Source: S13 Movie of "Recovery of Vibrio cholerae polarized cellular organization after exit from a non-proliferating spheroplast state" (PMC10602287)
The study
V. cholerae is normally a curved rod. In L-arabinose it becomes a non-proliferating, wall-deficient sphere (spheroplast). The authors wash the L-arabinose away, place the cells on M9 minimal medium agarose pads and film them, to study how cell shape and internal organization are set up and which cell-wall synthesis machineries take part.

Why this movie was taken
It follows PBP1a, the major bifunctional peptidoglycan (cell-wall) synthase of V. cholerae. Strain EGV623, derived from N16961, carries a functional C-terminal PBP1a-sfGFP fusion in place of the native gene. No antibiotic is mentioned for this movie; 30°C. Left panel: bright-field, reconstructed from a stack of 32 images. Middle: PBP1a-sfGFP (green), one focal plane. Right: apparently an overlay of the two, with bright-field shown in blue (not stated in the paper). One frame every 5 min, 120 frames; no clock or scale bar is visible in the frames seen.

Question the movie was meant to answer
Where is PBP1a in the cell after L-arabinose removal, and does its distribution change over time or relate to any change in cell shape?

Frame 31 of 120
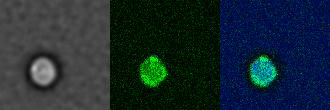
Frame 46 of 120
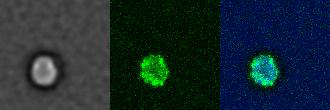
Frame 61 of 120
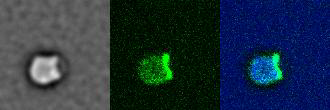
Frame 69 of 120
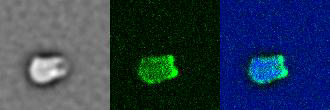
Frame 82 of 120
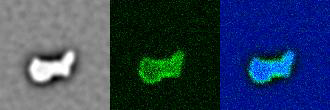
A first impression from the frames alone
PBP1a condenses onto one already flattening face while the rest of the envelope dims. Seen: one flank flattens in bright-field around frames 41-45. PBP1a is patchy on several parts of the rim at frames 46-52, then forms one continuous band by about frames 53-55. The deep notch comes later (58-61), and the opposite side dims as the band strengthens. Inference: a mobile synthase is captured by a face that is already different, probably the membrane facing a widened periplasm. Several patches giving way to one band looks like competition for a limited pool. The background does not predict such strong polarity for a largely dispersed class A synthase. Part of the brightness could be folded membrane or a membrane sheet seen edge-on.

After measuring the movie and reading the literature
Wall-building enzyme gathers where a round bacterium flattens
In the one filmed cell, as a wall-deficient round cholera bacterium starts to rebuild its shape, the wall-building enzyme PBP1a goes from scattered patches to one bright band on the face beside a translucent bulge while the rest of the cell dims, as the paper already describes apart from the dimming.

Everything said here about PBP1a comes from one cell in one focal plane, and the decisive tests (membrane dye, periplasm marker in this strain, FRAP, more cells) cannot be run on these data.

A V. cholerae spheroplast carries excess periplasm as a crescent on one side; recovery begins when the cell body engulfs it. In S1 the mCherry crescent marks one side for at least 12 frames while that side is still round; it then flattens and turns concave (1 of 1 cell; Fig 1).

In S13 PBP1a-sfGFP starts dispersed, with brighter top and bottom caps. Patches visible by eye at frames 43-52 give way to a band on the right face by 53-55, although a patchiness statistic does not rise. The right/left ratio goes from 0.98±0.12 to 2.3. Between frames 47-49 and 59-61 the band gains about 9,000 units, the rest loses about 16,000, and the total falls 7%, recovering by 62-65. The rest's density falls 23% with 4% area growth, so it is not mere dilution. Band and dimming are real; saturation makes the band an underestimate.

'Already flattening' is less secure. An upper-right facet flattens before GFP rises there at three of four contour thresholds, but not at the fourth; the face centre flattens nearly together with the band. The notch follows.

The best control is internal. The top face of the same cell also becomes concave, yet its PBP1a falls from 154 to 95. Flatness alone does not gather the enzyme; the side by the translucent lens does. Membrane folding at that side remains possible. FtsK-YGFP forms an even stronger band on its engulfing face, and starts while that face is still convex, so neither PBP1a specificity nor shape-first order can be generalised. FtsI is a weak negative control.

Under cefsulodin one face still flattens without engulfment. That cell had flat facets from the start, and Dörr 2015 reports that cefsulodin inhibits only PBP1B in this species, so it is weak evidence that the face forms without PBP1a activity.

The paper reports the core finding: patches round the circumference, concentration on the crescent side and persistence at the leading edge, with Fig 2B apparently showing this cell. Need-based binding has precedent for E. coli PBP1b, and the condensed periplasm was known. What remains new is measurement in one cell: loss elsewhere and a concave face without PBP1a. Capture and pool competition are inference. The finding is real, and already in print.

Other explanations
1. Membrane folding or general membrane enrichment at that face (20% as main cause). For: no dye; FtsK-YGFP reaches 2.7-2.9 times the median on its engulfing face (1 cell), so enrichment is not PBP1a-specific. Against: PBP1a's top face flattens and dims; YGFP-FtsI is 0.9-1.4 times on flat or concave facets, a weak control (no clear engulfment, ectopic fusion).

2. PBP1a shapes the face instead of being drawn to an existing one (about 20%, overlaps with the best account, which concerns location). For: band and flattening nearly coincide at the face centre; the strictest threshold reverses the order; FtsK is already 1.4-2.2 times enriched at frames 7-21 while its face is still convex (0.3-0.8), so enrichment need not wait for a flat face. Against: S12 under cefsulodin makes a flat, mildly concave face without engulfment (0.83 at frames 33-40 -> -0.67 at 57-64 -> -0.09 at 65-72; 1 cell). That test is weak: the cell already had two flat facets at frame 1, and Dörr 2015 says cefsulodin inhibits only PBP1B in V. cholerae.

3. New synthesis with local insertion (5% as sole cause). For: total rose 79,800 -> 98,400 before frame 49 and 91,300 -> 98,800 after frame 61. Against: total fell 7% while the band strengthened at 47-61.

4. Focus, bleaching or display artefact (<3%): steady background, band lasts more than 15 frames.

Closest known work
Nearest: PMC10602287 (source, opened). Same patches-to-band sequence and periplasm-side location. Left as new: only measurements in one cell (loss elsewhere, a concave face without PBP1a, a threshold-dependent order).
PMC4401780 (Dörr 2015, opened by keyword): in V. cholerae spheres the periplasm condenses into one compartment and often pushes the cytoplasm aside; YFP-PBP1A used as inner-membrane marker. Same anatomy; antibiotic-induced, no recovery of PBP1A in the passages read.
PMC7002073 (eLife 2020, opened by keyword): E. coli PBP1b bound fraction rises after wall damage, localisation 'need-based'. Precedent for capture; different protein, walled rods, single molecules.
PMC4063736 (Dörr 2014, opened by keyword): CsiV and LpoA in the PBP1A pathway; gap-sensing idea. No spheroplast band.
The source's reference 49 (recovery after wall antibiotics) was not found by search and not read.

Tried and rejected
Display rescaling: background steady. Flatness alone gathers PBP1a: top face refutes it; curvature-GFP correlation in the PBP1a cell is -0.05 (1-10), +0.54 (30-40), +0.21 to +0.31 (50-65), so flat sectors are not generally brighter (FtsI -0.16 to -0.49 goes the other way). Dilution by growth as the cause of dimming: area +4% against density -23%. Statistical rise in patchiness: not found. One onset frame for flattening: depends on threshold and angle. PBP1a-specific recruitment: FtsK does it too. Broad-rim GFP measure with a growing mask: replaced by peak signal near the bright-field edge. HubP (S28) as membrane control: focal, unsuitable. Not runnable: membrane dye ratio, FRAP, 3D, inactive or LpoA-blind PBP1a, more PBP1a cells.

